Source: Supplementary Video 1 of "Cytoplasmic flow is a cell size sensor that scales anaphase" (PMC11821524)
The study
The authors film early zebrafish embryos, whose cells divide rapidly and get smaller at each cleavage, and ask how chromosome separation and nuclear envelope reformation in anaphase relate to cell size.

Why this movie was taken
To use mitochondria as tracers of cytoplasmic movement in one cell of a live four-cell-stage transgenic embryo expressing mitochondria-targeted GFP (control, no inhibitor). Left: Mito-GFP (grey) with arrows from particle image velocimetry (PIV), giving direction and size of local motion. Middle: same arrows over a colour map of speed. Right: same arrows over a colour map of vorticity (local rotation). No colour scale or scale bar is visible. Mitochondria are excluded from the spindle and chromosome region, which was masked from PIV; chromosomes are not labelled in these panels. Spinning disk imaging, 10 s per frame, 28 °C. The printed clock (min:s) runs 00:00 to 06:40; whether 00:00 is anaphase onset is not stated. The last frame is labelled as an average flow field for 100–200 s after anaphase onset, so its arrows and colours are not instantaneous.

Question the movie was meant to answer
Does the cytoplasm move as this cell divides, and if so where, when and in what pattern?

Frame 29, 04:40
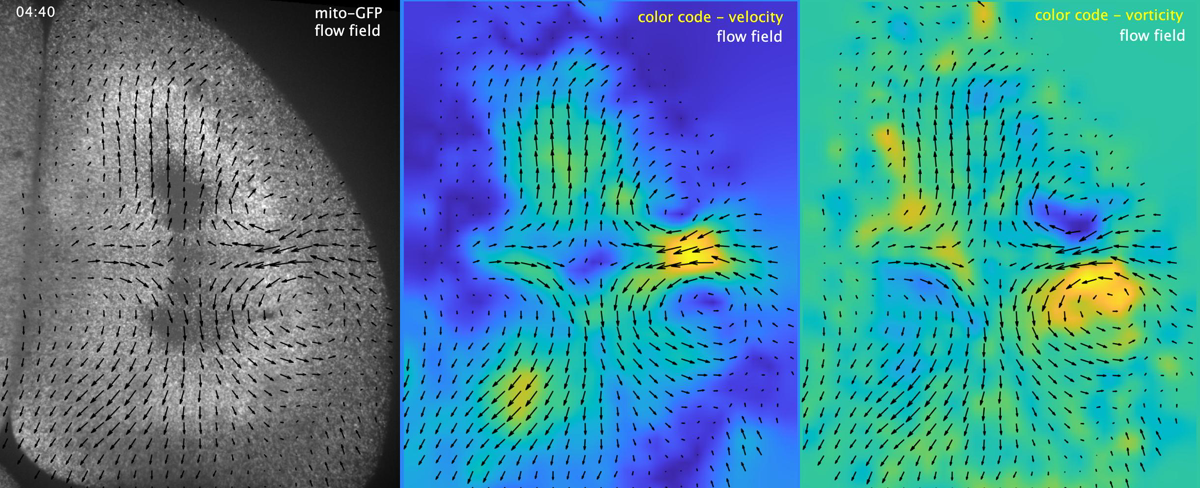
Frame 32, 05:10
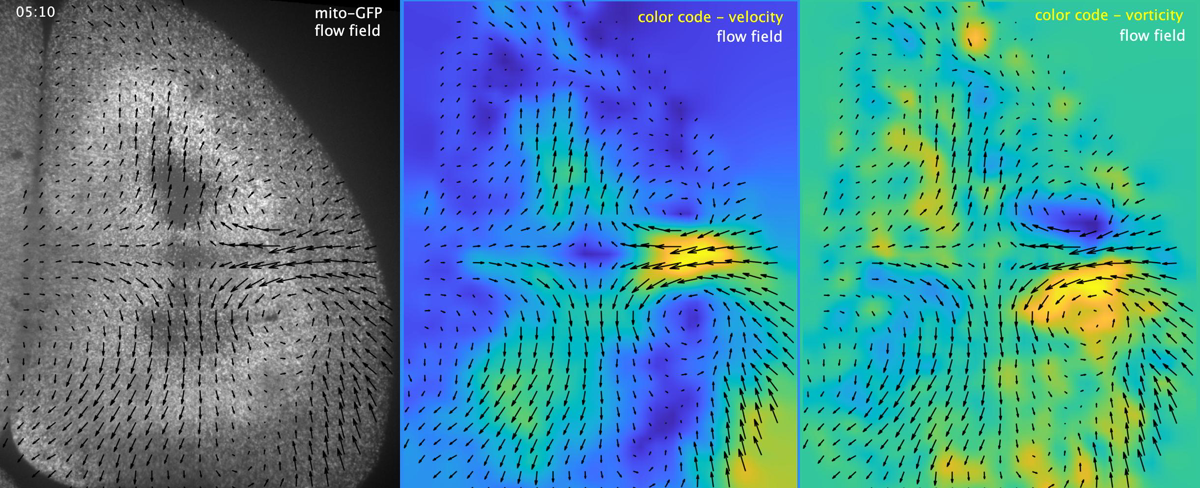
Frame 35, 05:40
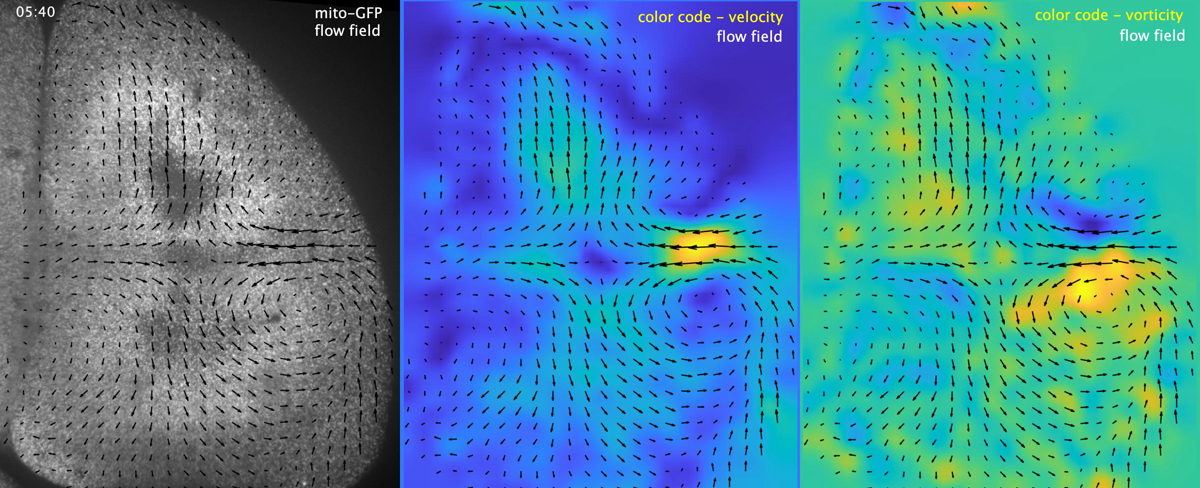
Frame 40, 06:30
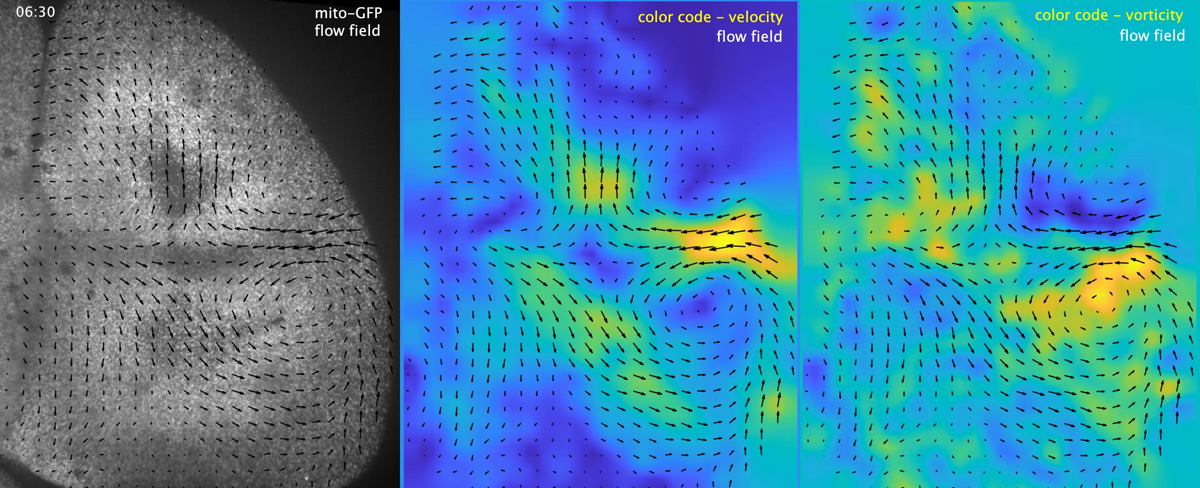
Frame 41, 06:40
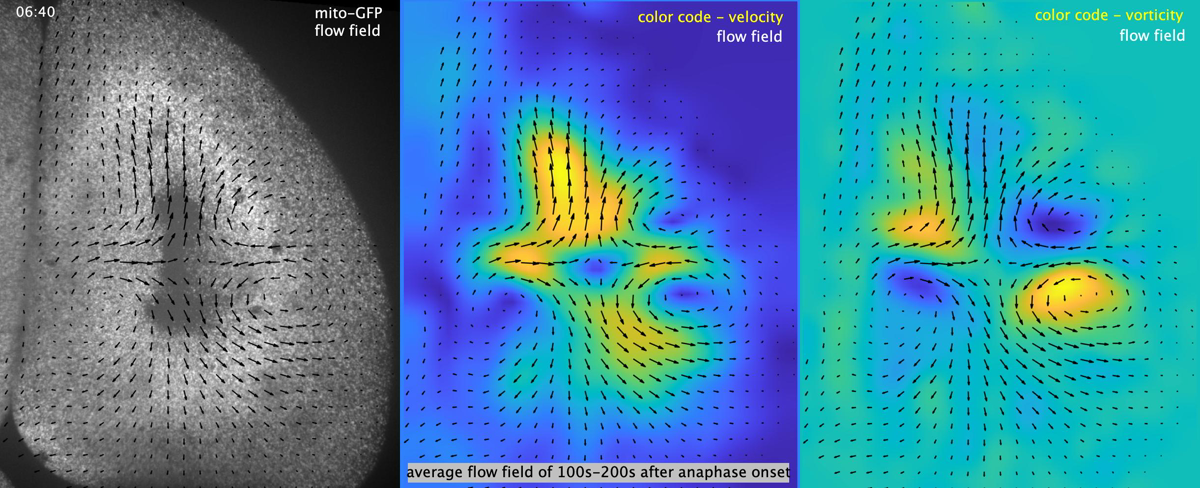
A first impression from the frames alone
The equatorial band keeps losing mitochondria while cytoplasm streams into it. Seen: a mitochondria-poor patch at the equator from 04:40 widens and darkens into a band from the contact side to the outer-facing side, although arrows show cytoplasm carrying mitochondria moving inward along and beside it. Inference: simple advection of mitochondria-rich cytoplasm should fill this zone. Either the jet imports mitochondria-poor peripheral cytoplasm as a streak, or mitochondria are actively cleared sideways into the two asters. The band also darkens on the neighbour-facing side, where inflow is weak, which favours local clearing there. The two halves of the band may form in different ways. Tracking within the band is less reliable because tracers are few.

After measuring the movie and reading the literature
Mitochondria thin out along the future cleavage plane
In one dividing fish embryo cell, a strip across the middle loses up to a quarter of its mitochondrial signal while cytoplasm streams in along it; incoming poorer edge cytoplasm explains the outer parts, but not the stretches beside the spindle, whose cause is untested.

Before cytokinesis a large embryonic cell must part its cytoplasm as well as its chromosomes. In this one cell, a strip along the future cleavage plane loses mitochondrial signal while cytoplasm streams in along it.

The strip is real but composite. With arrows masked, grey level from frame 20 to 40 falls from 140 to 110 on the contact side, 151 to 117 nearer the spindle, 137 to 102 just beyond it and 157 to 121 further out. The outermost jet hardly changes (122 to 112). Bleaching is about 6-7%, and texture falls with brightness. The central patch does not darken: it is left from the spindle and appears as the zones beside it fill with mitochondria.

The first reader expected simple advection to fill the strip. It does not: carrying frame 25 forward with the measured flow already gives -9.5 of the -16.7 mean equatorial change, because poorer edge cytoplasm is drawn in. That accounts for the outer arm. It does not account for the stretches beside the spindle, which should stay at 148 and 141 but end at 117 and 102.

In those stretches the mitochondrial velocities diverge in-plane, by about 0.035 per frame, against near zero in early frames and in a synthetic control. I first took this as the explanation. A wider test went against it: a mass balance using the divergence fits the whole cell worse than no model at all (rms 21.4 against 12.3), over-clears the equator (-27.3) and predicts gains elsewhere that are not seen. Part of the in-plane loss must therefore be made up from other depths, or the divergence is misjudged over long times (inference). So an extra local loss is seen; its cause is not.

The other movies help little. In Video 3, one cell without DNA, a dip forms on one of two sides (0.95-0.96 to 0.70-0.81), but divergence is near zero while it deepens. Video 2 could not be used. The paper's figures show an unremarked dark wedge in one cell and a pale microtubule gap between asters in another; I found no report of depletion in the text read.

A furrow approaching from above remains possible, since there is no depth information, though the outline does not indent.

The phenomenon is of a known kind. A 2026 preprint reports depletion of mitochondria, ER and vesicles from the midplane of frog egg extract, and of ER in medaka, with the same saddle flow. What remains new is one live zebrafish cell with the loss measured. An inert tracer imaged in depth beside mitochondria would decide.

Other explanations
1. Import of poorer edge cytoplasm for the whole band (15% as sole cause). For: x 275 traces back to x 306, grey 121, and is 121 at f40; advection alone yields over half of the mean equatorial drop. Against: x 225 traces to 139 and ends at 101; x 130 traces to 153 and ends at 116; the outer jet, 112-122, is brighter than the band at x 205-250.
2. Furrow approaching from above, or its shadow (20%; as contributor, more). For: the contact boundary shifts near the equator after about f36; loss of texture also fits defocus. Against: outer outline stable within 1-2 px; dimming begins before f30. No depth data, so not excluded.
3. Spindle remnant: explains the centre only. Flow in the arms is inward.
4. Motor clearing through stationary cytosol v bulk transport: not separable. The paper tracks fast radial dynein runs within about 40 µm of aster centres; the preprint argues for bulk actomyosin transport.
5. Bleaching or arrows: rejected for the arms.

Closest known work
Nearest: PMC13640693 (opened; bioRxiv 2026). After anaphase, mitochondria, ER and acidic vesicles are progressively depleted from the midplane in Xenopus egg extract; ER also in live medaka and fixed Xenopus embryos; Aurora B needed; flow outward from and inward along the midplane. Same: organelle, place, timing, saddle flow. Left as new: mitochondrial loss measured in one live zebrafish cell, and its split into an advected outer part and an unexplained inner part.
PMC7759381 (opened): saddle flow along the aster interaction zone in frog extract; not mitochondrial depletion, in the passages read.
PMC3749163 (abstract opening only): the reverse in HeLa, mitochondria recruited to the furrow.
PMC11821524: the source.

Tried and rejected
- In-plane continuity as a full account: my first reading, withdrawn. It matches x 205-250 (107 v 102) but over-clears x 110-155 (102 v 117) and the contact side (93 v 110), and fails cell-wide.
- Divergence repeating in Video 3: only in the last window.
- Darkening of the central patch: rejected.
- Streak import for the whole band: only the outer part fits.
- Arrow overlay faking divergence: synthetic control near zero.
- Outer-side furrow ingression: no outline indentation.
- Frame 41 not used; its image matches frame 20, r = 0.9987.
- A check returned no output; rerun as a check.

